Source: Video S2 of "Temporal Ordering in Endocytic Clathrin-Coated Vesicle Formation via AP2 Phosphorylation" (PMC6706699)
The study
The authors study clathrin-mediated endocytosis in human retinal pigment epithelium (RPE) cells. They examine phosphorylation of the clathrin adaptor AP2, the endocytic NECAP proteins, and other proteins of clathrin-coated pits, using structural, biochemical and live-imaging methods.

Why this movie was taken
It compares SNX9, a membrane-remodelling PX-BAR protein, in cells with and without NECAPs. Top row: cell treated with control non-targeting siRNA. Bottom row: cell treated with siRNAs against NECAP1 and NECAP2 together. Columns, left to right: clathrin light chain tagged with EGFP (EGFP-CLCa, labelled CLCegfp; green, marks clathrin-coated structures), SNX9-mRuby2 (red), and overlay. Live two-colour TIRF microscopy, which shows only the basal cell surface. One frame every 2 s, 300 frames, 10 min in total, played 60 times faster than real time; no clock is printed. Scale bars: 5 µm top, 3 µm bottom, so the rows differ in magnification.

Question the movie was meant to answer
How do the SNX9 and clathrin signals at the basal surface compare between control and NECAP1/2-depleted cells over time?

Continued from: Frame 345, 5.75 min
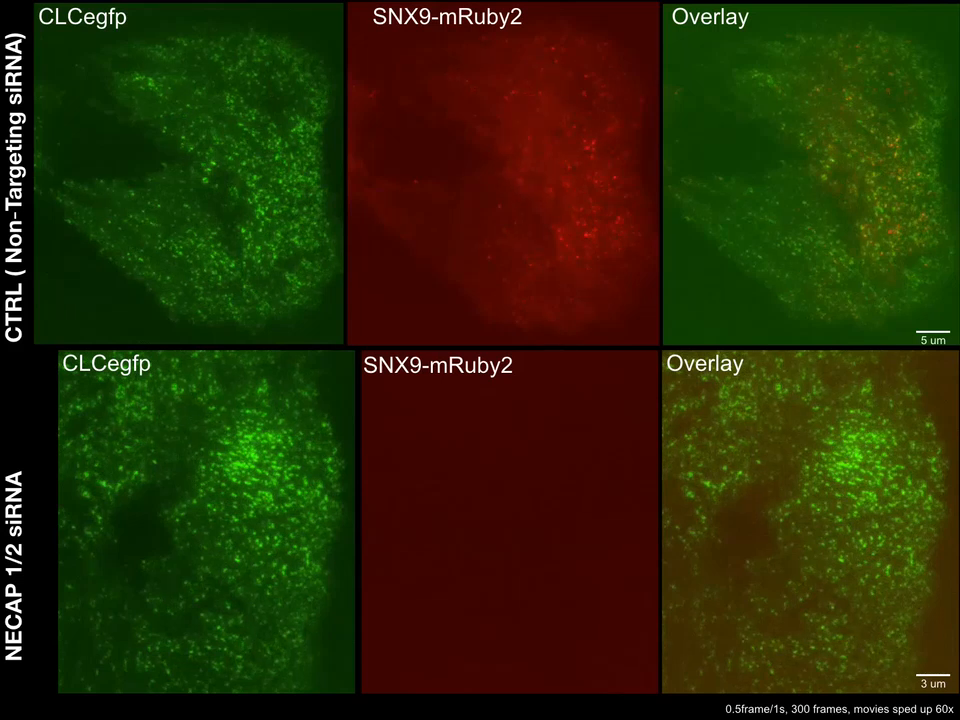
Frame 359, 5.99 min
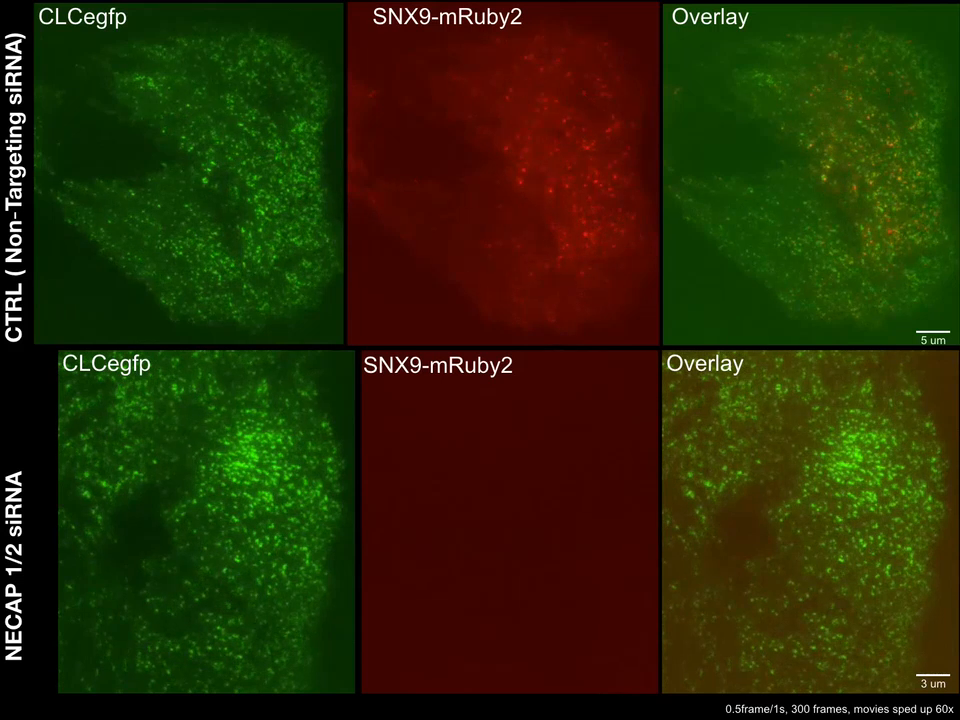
SNX9 is returning to the upper and central parts of the control cell's basal membrane, so the withdrawal I described was partly temporary and bleaching cannot explain all of it. New puncta emerge over about the last 10 s, raising the number of distinct ones by roughly a quarter, while those in the lower right-hand region dim and rearrange. The clearest gain is along the inner, left-hand edge of the SNX9-rich domain, where bright puncta appear beside or on EGFP-CLCa structures that were already there at 5.75 min. SNX9 arriving after clathrin fits late recruitment to maturing coats, although a long-lived clathrin platform could host the same binding; the brightest inner-edge coat had already carried SNX9 once, at about 5 min. Because many sites brighten almost together while the diffuse SNX9 pool does not rise, a regional change in phosphoinositides or actin may favour binding. Clathrin shows no matching gain, so focus is an unlikely cause.

In the depleted cell, the clathrin array and dense cluster are unchanged and still lack visible SNX9.

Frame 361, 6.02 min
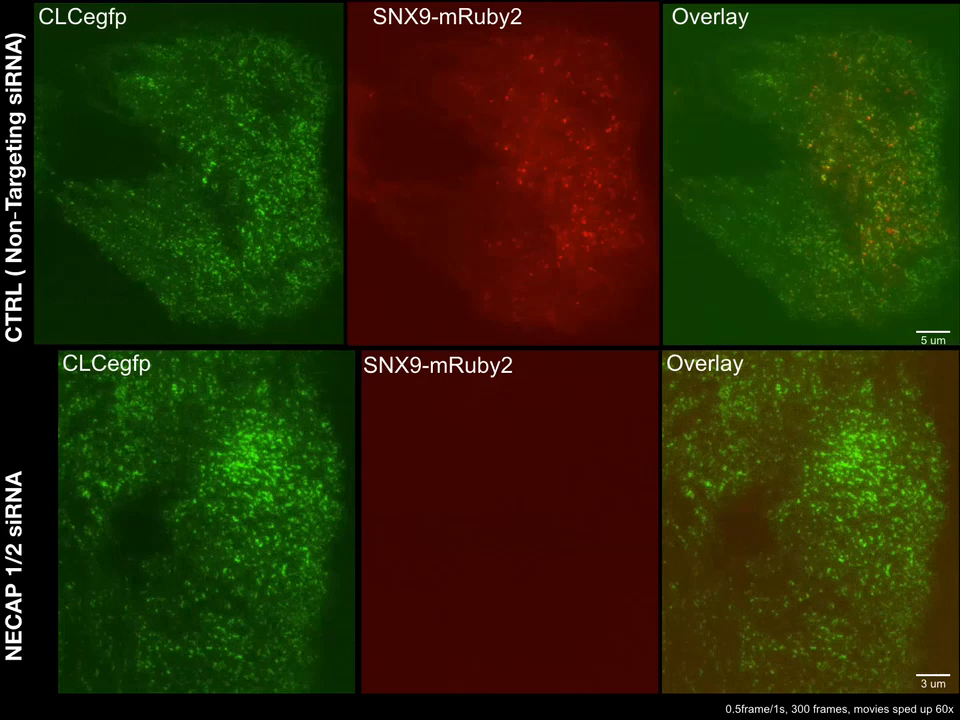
SNX9 keeps its renewed hold on the upper and central parts of the control cell's basal membrane. The puncta along the inner edge of the SNX9-rich domain largely stay in place over these 2 s, so the recent return reflects assemblies that outlast a single exposure. Bright SNX9 puncta also remain in the lower right-hand region, so the dimming I described there was rearrangement rather than withdrawal. Small differences in individual puncta are not reliable evidence of binding or release here, because the texture of the clathrin image shifts in both cells at once, pointing to image encoding rather than coat remodelling.

The depleted cell likewise keeps its coats and dense cluster, with no visible SNX9. Two seconds is a small step in coat maturation, so this interval neither strengthens the case for failed recruitment nor resolves the expression caveat.

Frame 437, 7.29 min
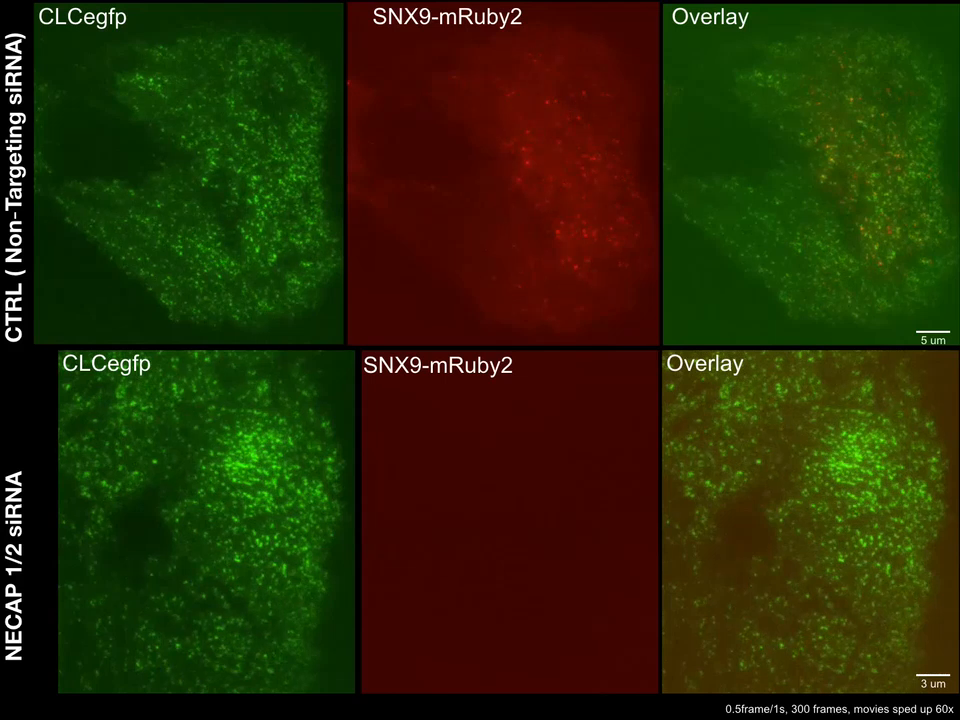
SNX9 is again clearing from many sites on the control cell's basal membrane, while a sparser set of puncta remains along the inner edge of its domain and in the lower right-hand hot spot. The number of distinct puncta falls by about a third and the diffuse pool thins with it. The hot spot stays crowded until about 6.7 min and then resolves into separate puncta. Those near the upper right margin mostly fade, so the regional return I described lasted about a minute or less. Bleaching may deepen this dimming, but the different arrangement of the surviving puncta points to exchange as well.

At the inner edge, SNX9 on the brightest EGFP-CLCa structure peaks near 6.4 min and then falls by more than half, while the clathrin dims by about a third but stays. That coat has now gained and released SNX9 twice without disappearing, so it is probably a long-lived platform, perhaps one that buds repeatedly, or one where SNX9 binding aborts.

The depleted cell retains abundant coats and its dense cluster, with no visible SNX9. Its contrast with the control persists, but low expression remains an alternative to failed recruitment.

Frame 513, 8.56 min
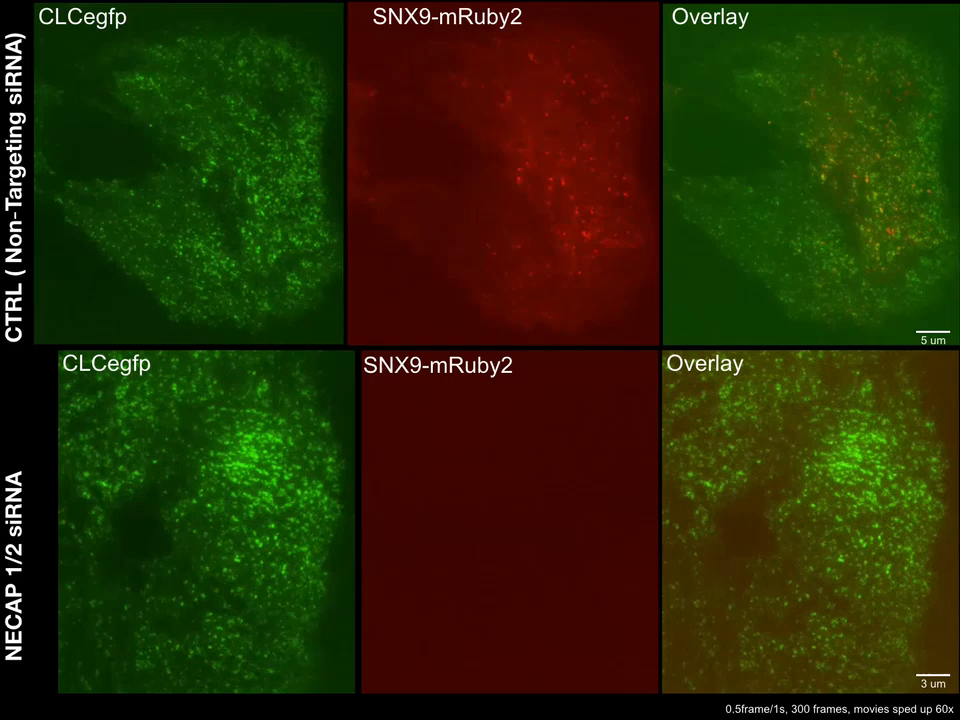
SNX9 is repopulating the control cell's basal membrane by replacing one set of puncta with another, so the clearing I described was again temporary. The membrane stays occupied throughout these 76 s, but the arrangement keeps changing: bright puncta stand out along the inner edge and in the hot spot by about 8.3 min and remain 13 s later, while the lowest hot-spot puncta are lost. New puncta also appear near the upper margin. The diffuse SNX9 pool, which had thinned since about the first minute, stops falling near 7.5 min and edges up, which bleaching cannot do, so more SNX9 is probably reaching the basal membrane. My idea that the hot spot cycles as a unit now looks too strong, as asynchronous recruitment and release at neighbouring sites could produce its swings. Several inner-edge puncta overlap EGFP-CLCa, as late-stage pits would. Clathrin keeps its brightness, so the SNX9 changes are not a change of focus.

The depleted cell keeps its abundant coats, and its dense cluster is only slightly rearranged. After more than eight and a half minutes no coat visibly gains SNX9, which fits failed late recruitment but still cannot exclude low SNX9-mRuby2 expression.

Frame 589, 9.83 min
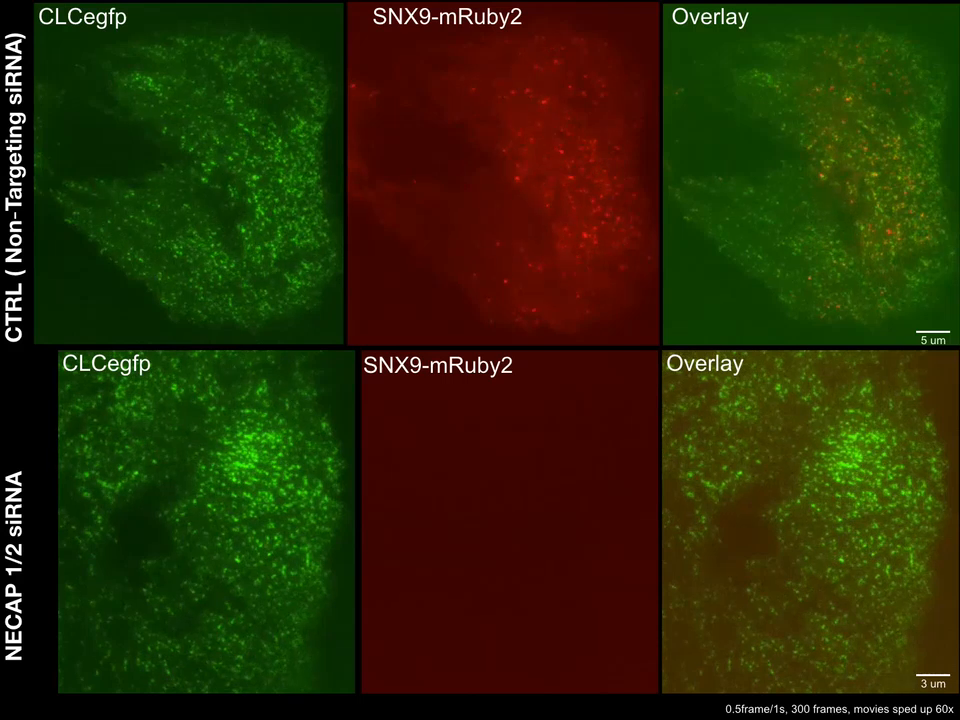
SNX9 is being recruited to sites across a wider part of the control cell's basal membrane, including the lower region where it had been sparse. The diffuse SNX9 pool climbs by about a tenth over these 76 s and distinct puncta become more numerous, while clathrin stays steady, so the gain is specific to SNX9. Several discrete SNX9 puncta stand out near the lower margin only in the last 10-15 s, and others brighten in the upper part. Inner-edge puncta dim at about 9.2-9.4 min before becoming distinct again, though image encoding may exaggerate that dip. The hot spot stays occupied while its puncta rearrange, which favours asynchronous turnover at neighbouring sites over one cycling assembly. Since the new puncta form among clathrin coats already present, SNX9 probably joins a changing subset of them, some perhaps nearing scission.

The depleted cell keeps abundant coats and its dense cluster, still without visible SNX9. Over nearly ten minutes, clathrin assembly has therefore outlasted any detectable SNX9. This fits NECAPs supporting SNX9 recruitment, but one cell per condition, with no visible diffuse SNX9-mRuby2 in the depleted one, cannot exclude low expression.

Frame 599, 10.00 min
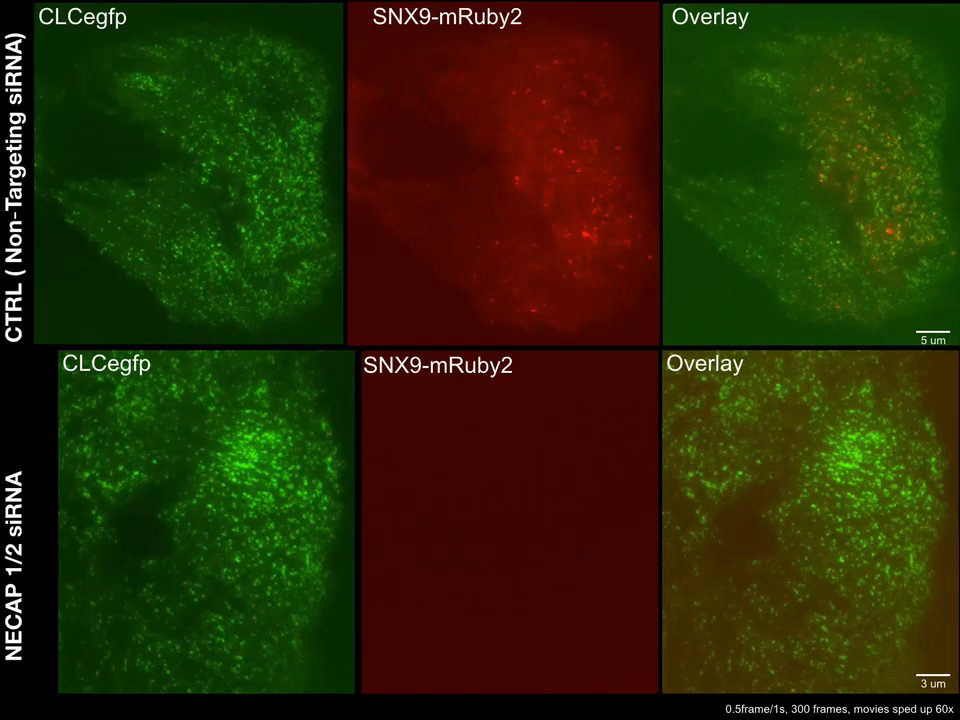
SNX9 is concentrating in the control cell's right-hand hot spot while letting go of sites elsewhere. Over these 10 s, a hot-spot assembly brightens into a compact, slightly elongated structure, and several puncta lower in the cell fade. One of these, present for only about 22 s, is still distinct at 9.95 min and nearly gone 3 s later, whereas another near the lower margin persists. The wider recruitment I described was therefore partly brief, lasting tens of seconds at some sites. At the lost punctum a modest clathrin signal had been building and is still there when SNX9 goes, so this SNX9 may have bound abortively, or left just ahead of the coat. The hot-spot assembly shows much more SNX9 than clathrin in the overlay, so it is probably more than a single pit, perhaps an actin-linked site or several pits together.

The depleted cell ends with abundant coats and its dense cluster, but no visible SNX9. The movie is consistent with NECAPs supporting SNX9 recruitment but not basic clathrin assembly; low SNX9-mRuby2 expression remains unexcluded.

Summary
Clathrin coats concentrate cargo and bend the membrane. From other work, SNX9 usually joins late, linking curvature and phosphoinositides to dynamin and actin (PMC5481832). In the control cell, SNX9 continually exchanges among basal-membrane sites while EGFP-CLCa coats remain abundant for 10 min. Puncta lasting more than a few seconds typically last about 16 s, and over half lie on clathrin. On average, the clathrin beneath such a burst grows slightly until SNX9 peaks, then falls by about 40% within 20-30 s, as late recruitment to pits predicts; clear examples end at about 0.85 and 1.9 min. Other sites are not simple pits: a clathrin-free row near the upper margin, central bars that fade and return through most of the movie, and a right-hand hot spot that fills by 3.21 min, disperses, and forms a compact assembly again at 10.00 min. SNX9 thins from about 1 min to a low near 7.3 min, interrupted by a brief return at about 6 min, then partly recovers. Clathrin stays steady, so bleaching or focus alone cannot explain this. The NECAP1/2-depleted cell keeps abundant coats and a dense cluster. The one patch in its SNX9 channel fades within a minute at the same rate as the background haze, so it is probably autofluorescence, and no coat visibly gains SNX9. Scission itself is not visible in either cell.

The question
Clathrin assembles at the basal surface of both cells, but SNX9 appears on coats only in the control. There, about 57% of SNX9 puncta overlap clathrin, four times the chance level, at 0.00, 3.21, 6.02 and 10.00 min alike. In the depleted cell the SNX9 channel does not follow the clathrin pattern at any time tested. The movie answers the descriptive comparison clearly, and the cause only partly. It is consistent with NECAPs supporting SNX9 recruitment, but the depleted cell also lacks a visible diffuse SNX9-mRuby2 outline, so low expression could explain the absence. Display scaling is a weaker explanation, because background haze is similar in both rows. There is one cell per condition, and magnification differs, so coat density and size cannot be compared by eye.

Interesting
First, SNX9 repeatedly accumulates at one control hot spot (3.21, about 4.2, about 4.9 and 10.00 min), exceeding the matching clathrin signal in the overlay. Local phosphoinositides or actin may favour it, or neighbouring pits may mature together. Recurrence is fairly certain, the cause is not. Imaging phosphoinositide and actin probes, then acutely inhibiting Arp2/3, would test this.

Second, the control cell's left-hand lobes carry many coats but little SNX9: about 2% of coats there have it at any moment, against about 17% in the right-hand domain. Coats there may mature differently, or less SNX9 may be available locally. The asymmetry is clear, though uneven illumination or adhesion could contribute. Mapping dynamin and transferrin uptake by region, with a membrane marker, would help.

Third, the depleted cell's clathrin pattern, including its dense cluster, is longer-lived: at matched scale, patterns 5 min apart correlate at about 0.73, against 0.51 in the control. Its coats could be stalled for want of late machinery, or this cell may simply be less active. The difference is measured in one cell each, so its link to NECAP loss is not established. Clathrin FRAP, single-pit tracking in many cells and siRNA-resistant NECAP rescue could distinguish these.

